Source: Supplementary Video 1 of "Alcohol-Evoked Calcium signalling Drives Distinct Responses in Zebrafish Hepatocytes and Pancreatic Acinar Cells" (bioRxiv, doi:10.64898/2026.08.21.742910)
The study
The authors expose living zebrafish larvae to ethanol and compare the roles of calcium signalling in two digestive cell types, liver hepatocytes and pancreatic acinar cells.

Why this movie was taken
It is the control (no ethanol) recording for the pancreas calcium imaging; a separate movie shows ethanol-treated larvae. The larva is 6 days post-fertilization and carries Tg(ela3l:GCaMP6s), which expresses the calcium sensor GCaMP6s in pancreatic acinar cells (green, brighter when calcium rises). For this type of imaging, larvae were immobilised with tubocurarine in agarose and filmed by confocal microscopy; the methods describe maximum-intensity projections of Z-stacks. Single panel. The printed clock (mm:ss) runs from 00:00 to 09:29 over 24 frames, about 25 s apart on average; the methods state 45 s intervals and the text 12 min of imaging, so the exact timing is unsure. The scale bar is unlabelled in the movie; the matching figure gives 50 µm, probably the same here.

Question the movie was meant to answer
How does the GCaMP6s signal in acinar cells behave over several minutes in a larva not given ethanol?

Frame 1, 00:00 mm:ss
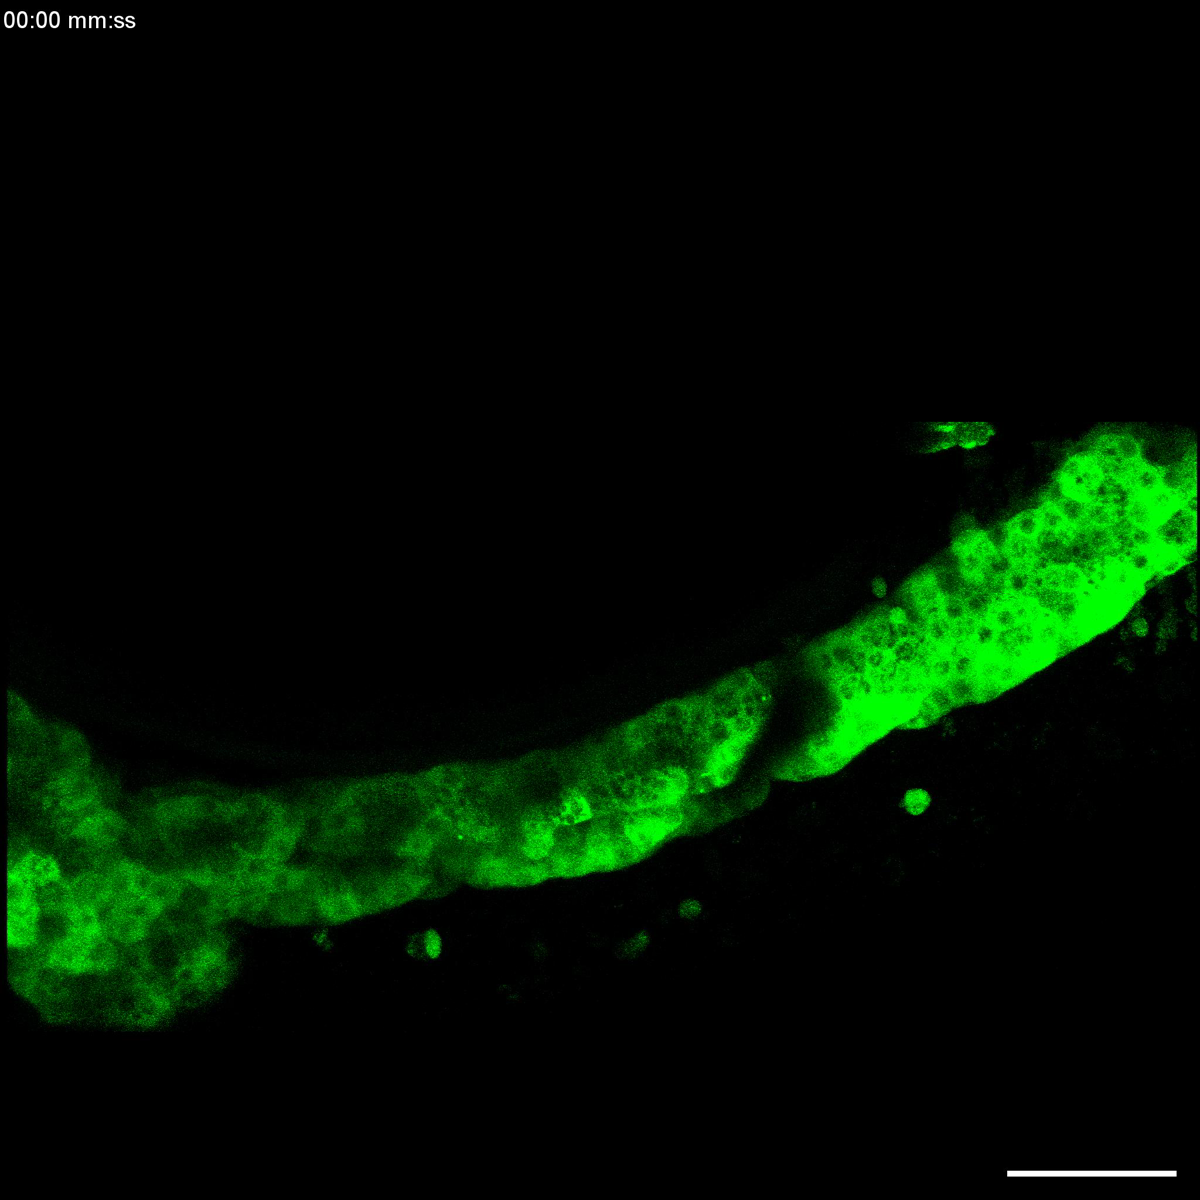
The exocrine pancreas of this 6-day larva is a long strip of acinar cells, broader at one end, probably the head, and running on as the narrower body and tail. Acinar cells make digestive enzymes, pack them into zymogen granules at the apical pole and release them into ducts. In acinar cells generally, hormonal or neural stimulation opens calcium stores in the ER, and the resulting rises, often oscillating, trigger granule exocytosis; pumps then restore low calcium, since prolonged elevation can damage the cell. GCaMP6s here reports that calcium, and this ethanol-free larva shows how much activity occurs without the challenge.

At the start, the sensor is detectable throughout the tissue but uneven: cells toward the tail are much brighter, some saturated, while most of the body is dim, with a few brighter single cells or small groups. One frame cannot separate higher calcium from more sensor or better optical access, so only changes over time will identify signalling. Round dark spaces within the cytoplasm are probably nuclei, with smaller ones perhaps granules, both lacking the sensor. A dark band crossing the gland may be a vessel or an overlying pigment cell shading it. The isolated bright cells outside the gland cannot be identified from this frame.

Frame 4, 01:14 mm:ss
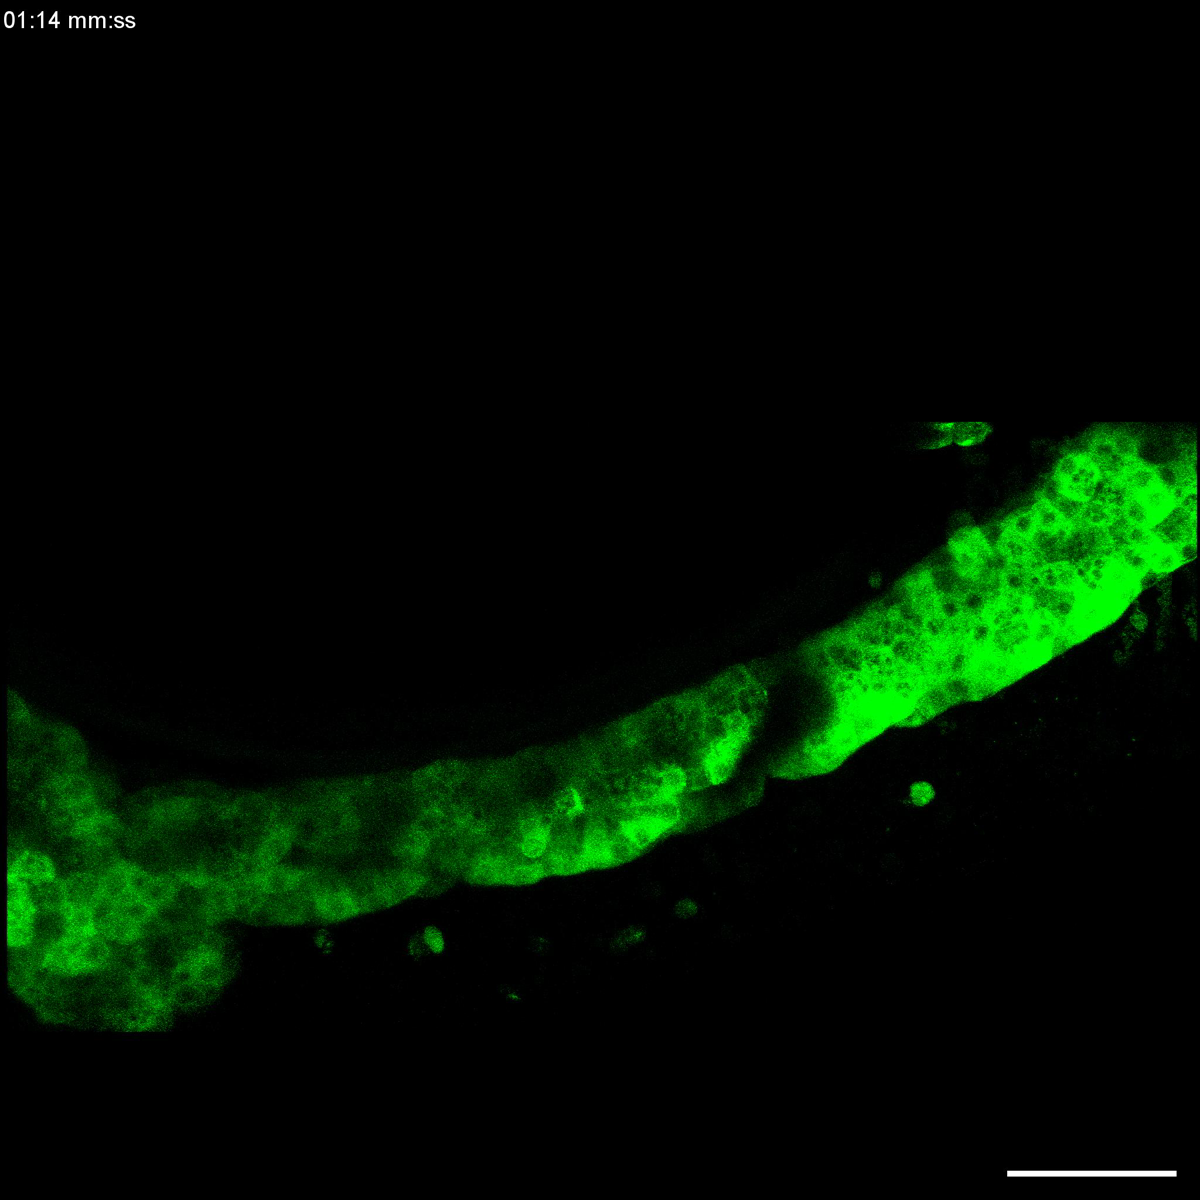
The acinar cells show no calcium flare in this first minute or so: no cell brightens and recovers, and no wave passes from neighbour to neighbour. The tail remains much brighter than the body, and most of the same individual bright cells persist, so the unevenness is a standing difference, from resting calcium, sensor amount or optical access, rather than a set of brief spikes caught by chance.

The signal is not flat, however. The inner half of the body, toward the probable gut wall, dims by about 14%, the tail by about 5%. One bright mid-body cell, its cytoplasm already pitted with small sensor-free spaces, shrinks to a crescent, while its neighbour shows a clearer rim around a dark centre, probably its nucleus. Falling calcium is possible, but the fine texture changes too, and a small round cell just outside the tail on the gut side also fades, so a slight change in tissue depth is the likelier cause.

Quiet here does not mean silent. In acinar cells generally, spikes can last only seconds and fall between samples, and saturation in the tail could hide further rises.

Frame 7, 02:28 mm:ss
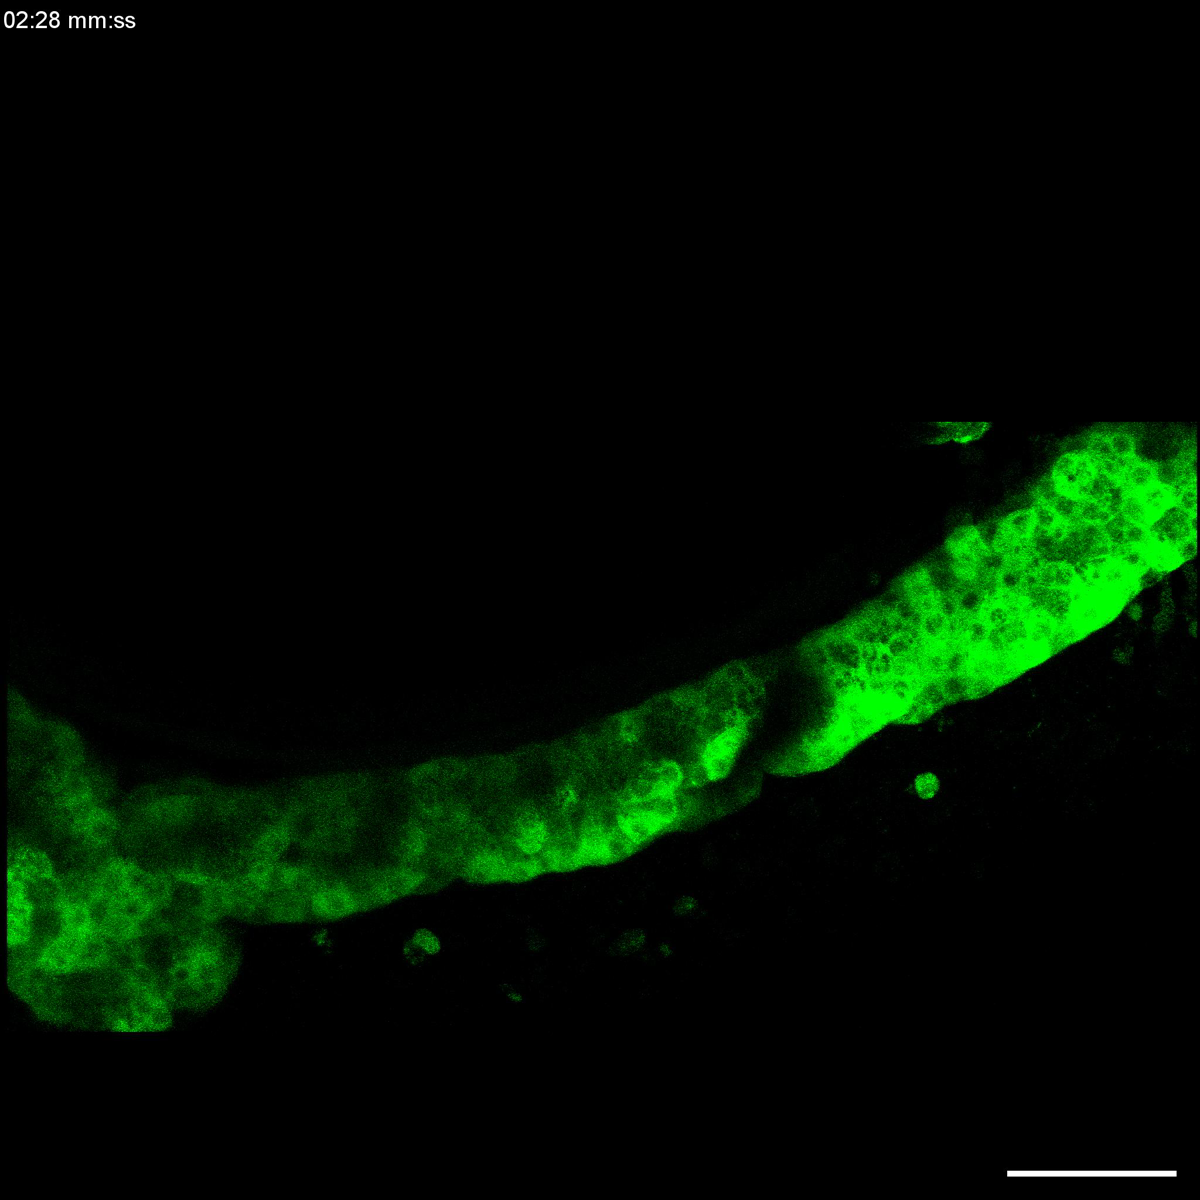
The acinar cells pass a second minute without a calcium flare: no cell brightens and recovers, and the tail-to-body difference persists. Without ethanol, these cells show no strong, sustained calcium rise that this sampling could catch. The slow change is downward, and uneven: the inner half of the body, toward the probable gut wall, loses about a fifth of its signal while its outer margin changes little.

The bright mid-body cell noted earlier keeps fading until only a faint remnant is left. A slow decline from an earlier calcium rise would fit, but its neighbour loses its dark centre as several cells beside the dark band gain one, becoming bright rims around probable nuclei. Calcium changes alone would not move nuclei in and out of view, so the gland is more likely drifting slowly in depth, perhaps pushed by gut movement or settling in the agarose. The small round cell on the tail's gut side has almost vanished, which fits this too.

The isolated cell below the tail moves about 3 µm toward the gland and tailward, while the gland shifts only about 1 µm headward and the smaller isolated cells about 1 µm. Its displacement therefore looks like its own, probably crawling, rather than whole-larva drift.

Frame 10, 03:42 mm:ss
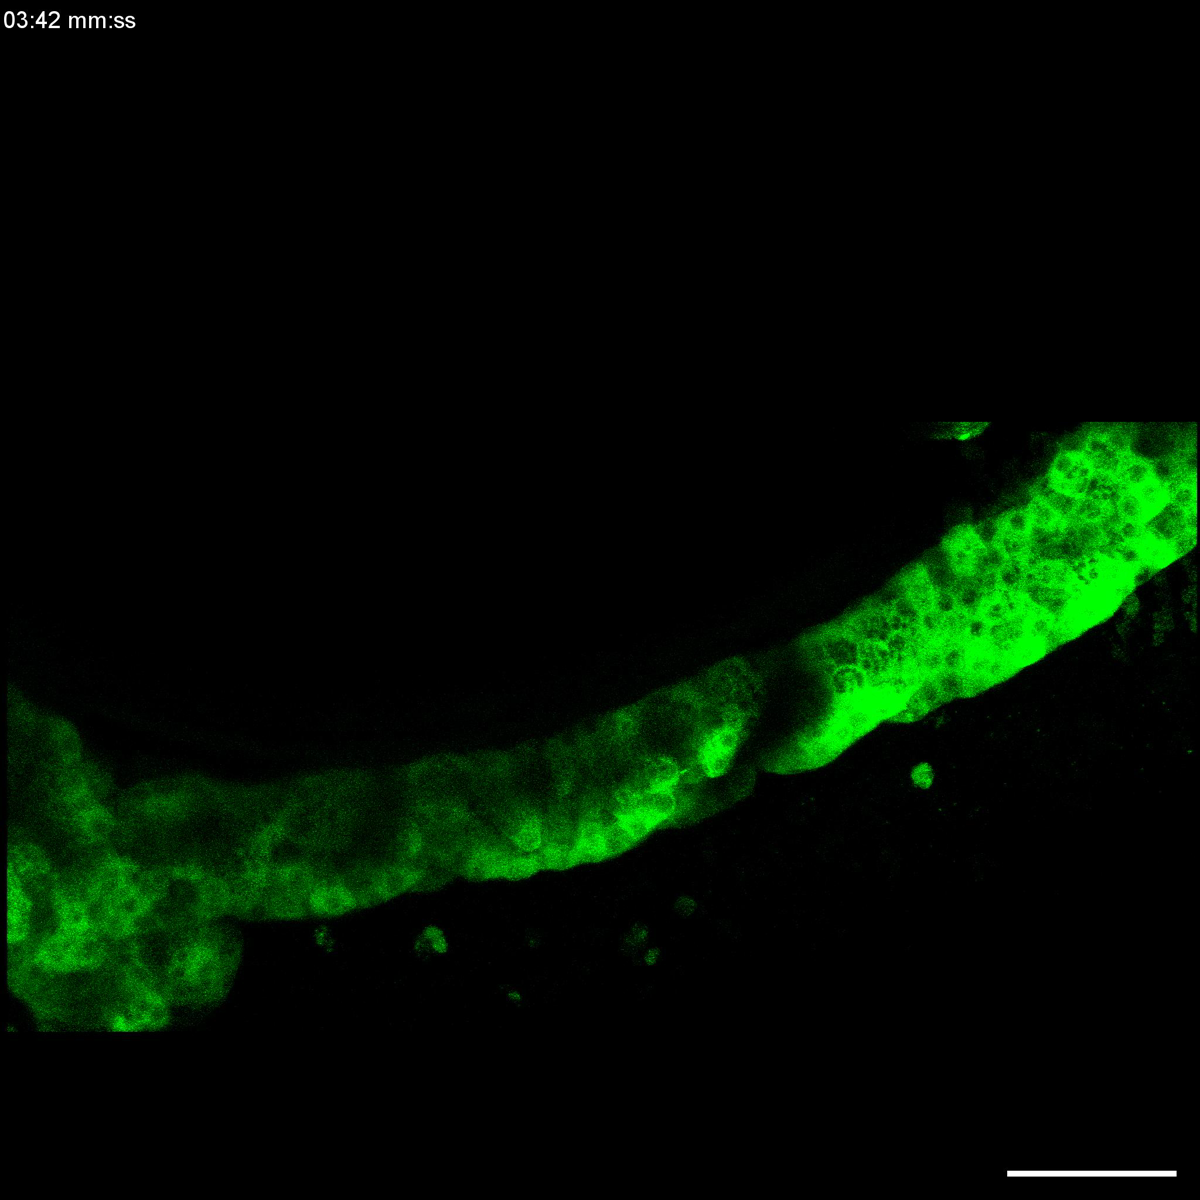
The acinar cells still show no calcium flare: none brightens and recovers between 02:28 and 03:42, and the tail stays bright beside a dim body. Nearly four minutes without a sustained, gland-wide rise fits resting tissue, although spikes shorter than the sampling gap, or rises within the saturated tail cells, would be missed. The body's inner half loses about another fifth of its signal, while the outer margin barely changes.

Which part of each cell is in view also changes. The last remnant of the fading mid-body cell is gone, while a thin bright edge appears between cells beside the dark band. In the tail, clusters of small dark round spaces become clearer within the bright cytoplasm. These may be zymogen granules or other vesicles excluding the sensor; their appearance alone does not show secretion. Such patchy changes, with one side of the gland dimming and no matching rise in whole cells, still favour slow depth drift.

The gland near the dark band slides about 2 µm headward, most of it in one step, whereas the isolated cell below the tail moves about 3 µm, mainly toward the gland. The directions differ, so shared tissue movement explains only part of the cell's path.

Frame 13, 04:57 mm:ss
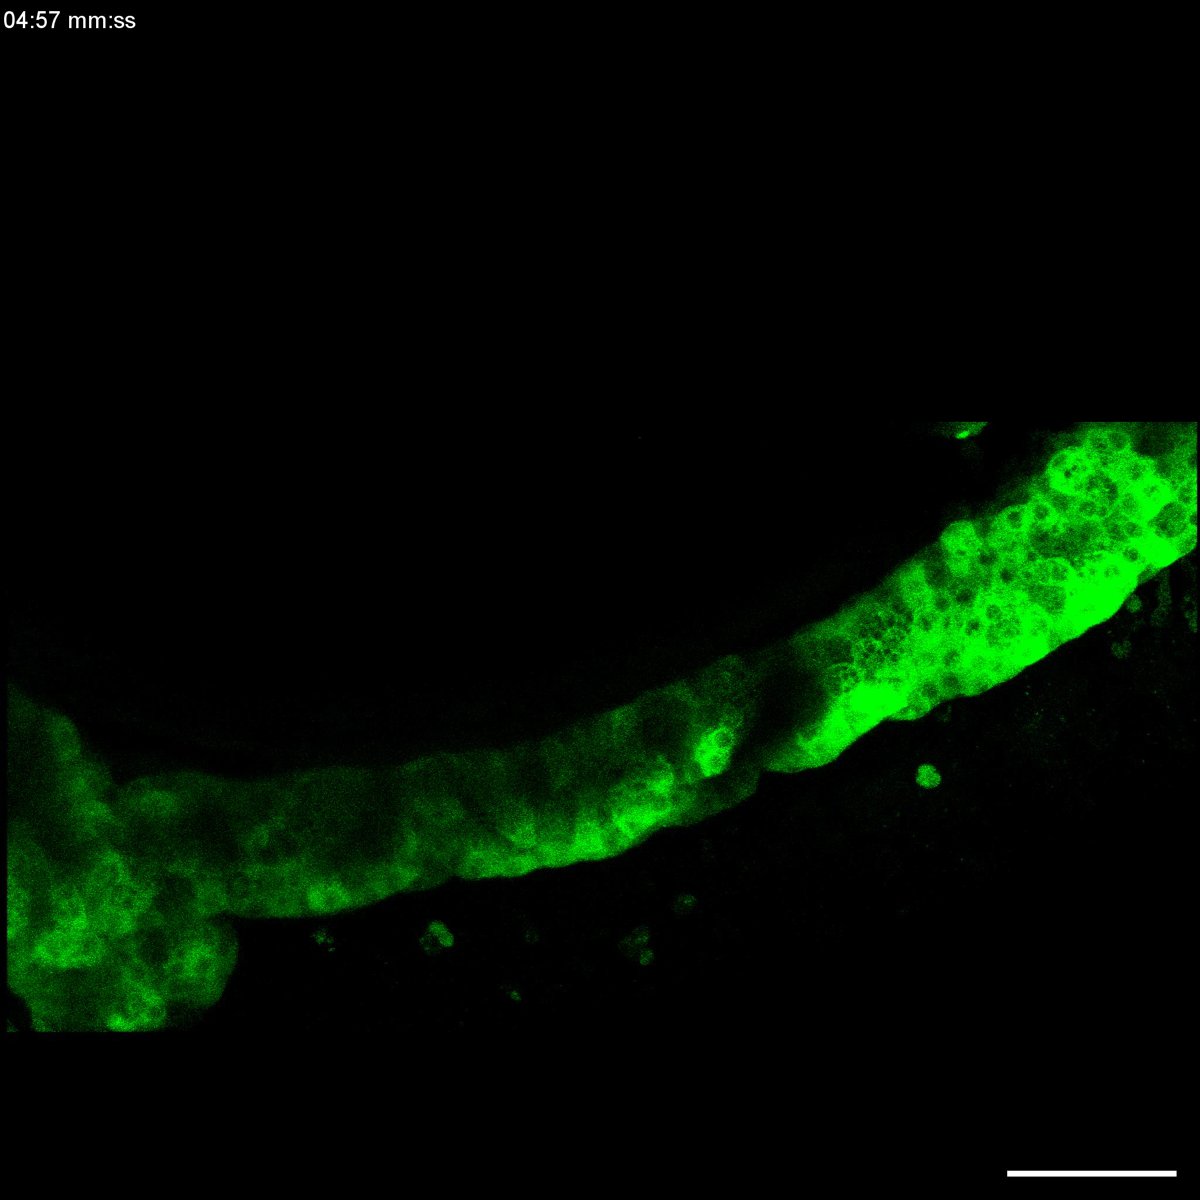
The acinar cells show no calcium flare through a fifth minute: no whole cell brightens and recovers, and the bright tail and dim body persist. Resting control tissue still shows no sustained rise, within the limits of sampling and saturation. The body's inner half dims a further 13% or so, while its outer margin holds.

Internal structure continues to change. In the tail beside the dark band, sensor-free spaces now form a tight honeycomb separated by thin cytoplasm. Zymogen granules packed at a cell's apical end would look like this, but the spaces seem about 2–3 µm wide if the bar is 50 µm, so large granules or vacuoles are both possible. The bright cell on the band's other side gains a clearer rim, while its neighbours lose theirs, again favouring a depth change over calcium signalling.

The gland moves by about 1 µm, the body headward and parts of the tail slightly tailward. The two brightest isolated cells outside it shift 2–3 µm tailward, but a smaller one beside them barely moves. If the tissues were sliding past each other, all should shift together, so these two are more likely moving on their own.

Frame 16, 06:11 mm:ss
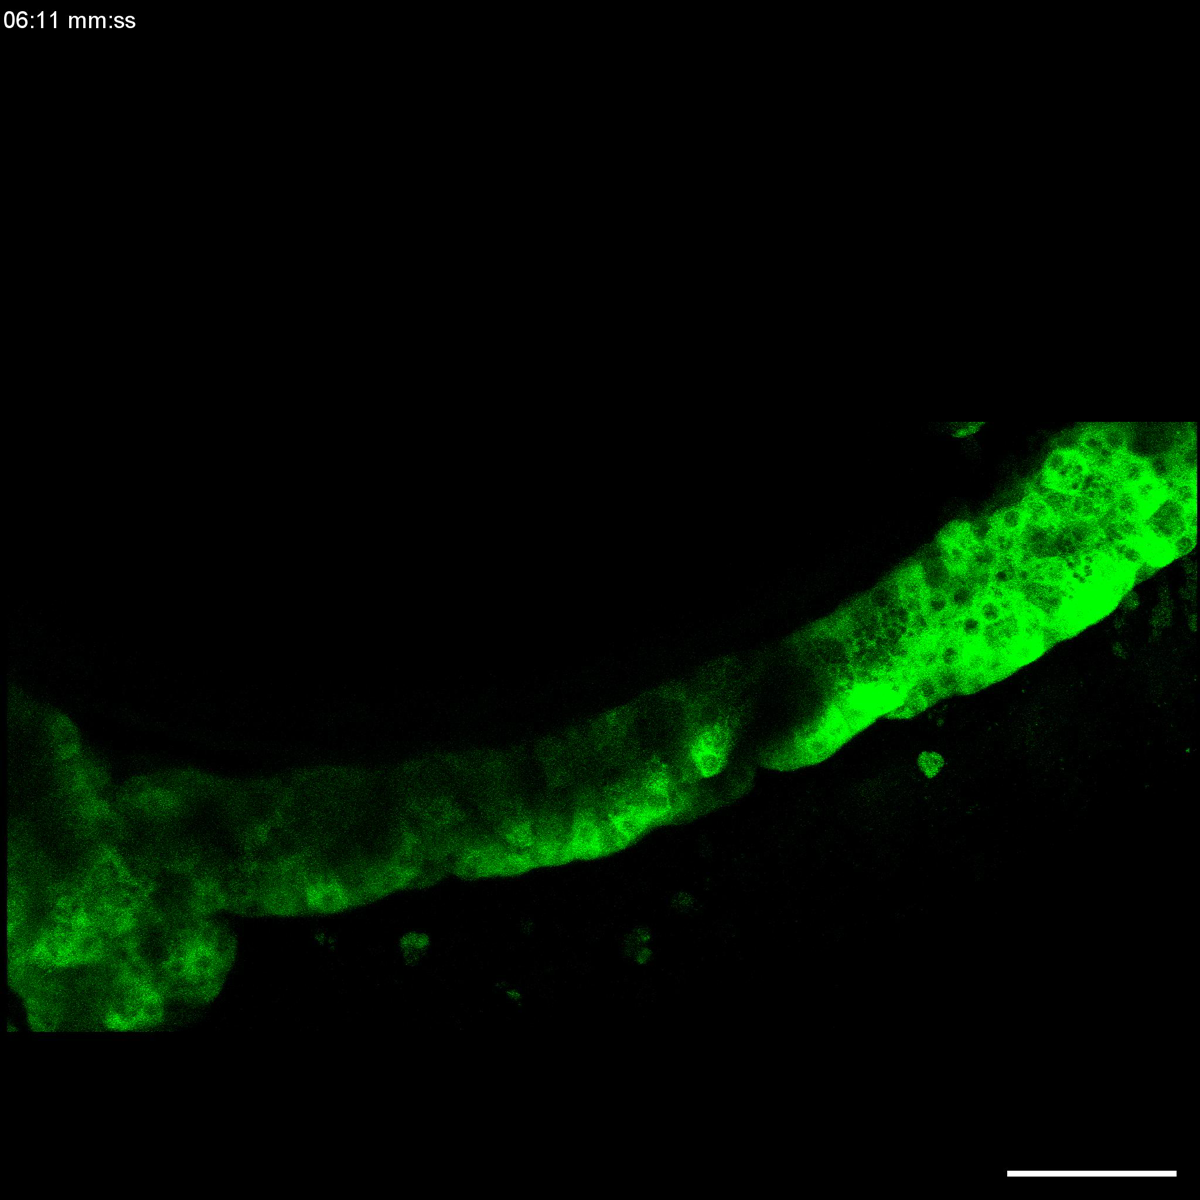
The acinar cells show no calcium flare past six minutes: no whole cell brightens and recovers, and no wave crosses the gland, so the control tissue still appears quiescent at this sampling. The body's inner half keeps dimming, by about 10%.

Sensor-free spaces keep changing. The honeycomb beside the dark band loses its crisp outlines, while small round spaces sharpen within bright cytoplasm farther along the tail, and a bright patch in mid-body fades to a speckled remnant. Such patchy exchange, while the gland creeps about 1 µm headward, still fits slow depth drift better than granule release or falling calcium.

Outside the gland, one isolated cell below the body moves about 8 µm headward, mostly in one step, and becomes compact, while its nearest neighbours barely move. The cell below the tail moves about 4 µm toward the gland and changes from round to angular. Movement on this scale, with a change of shape and without the surroundings, points to active crawling. They may be phagocytes carrying sensor or autofluorescent material, but their identity is untested.

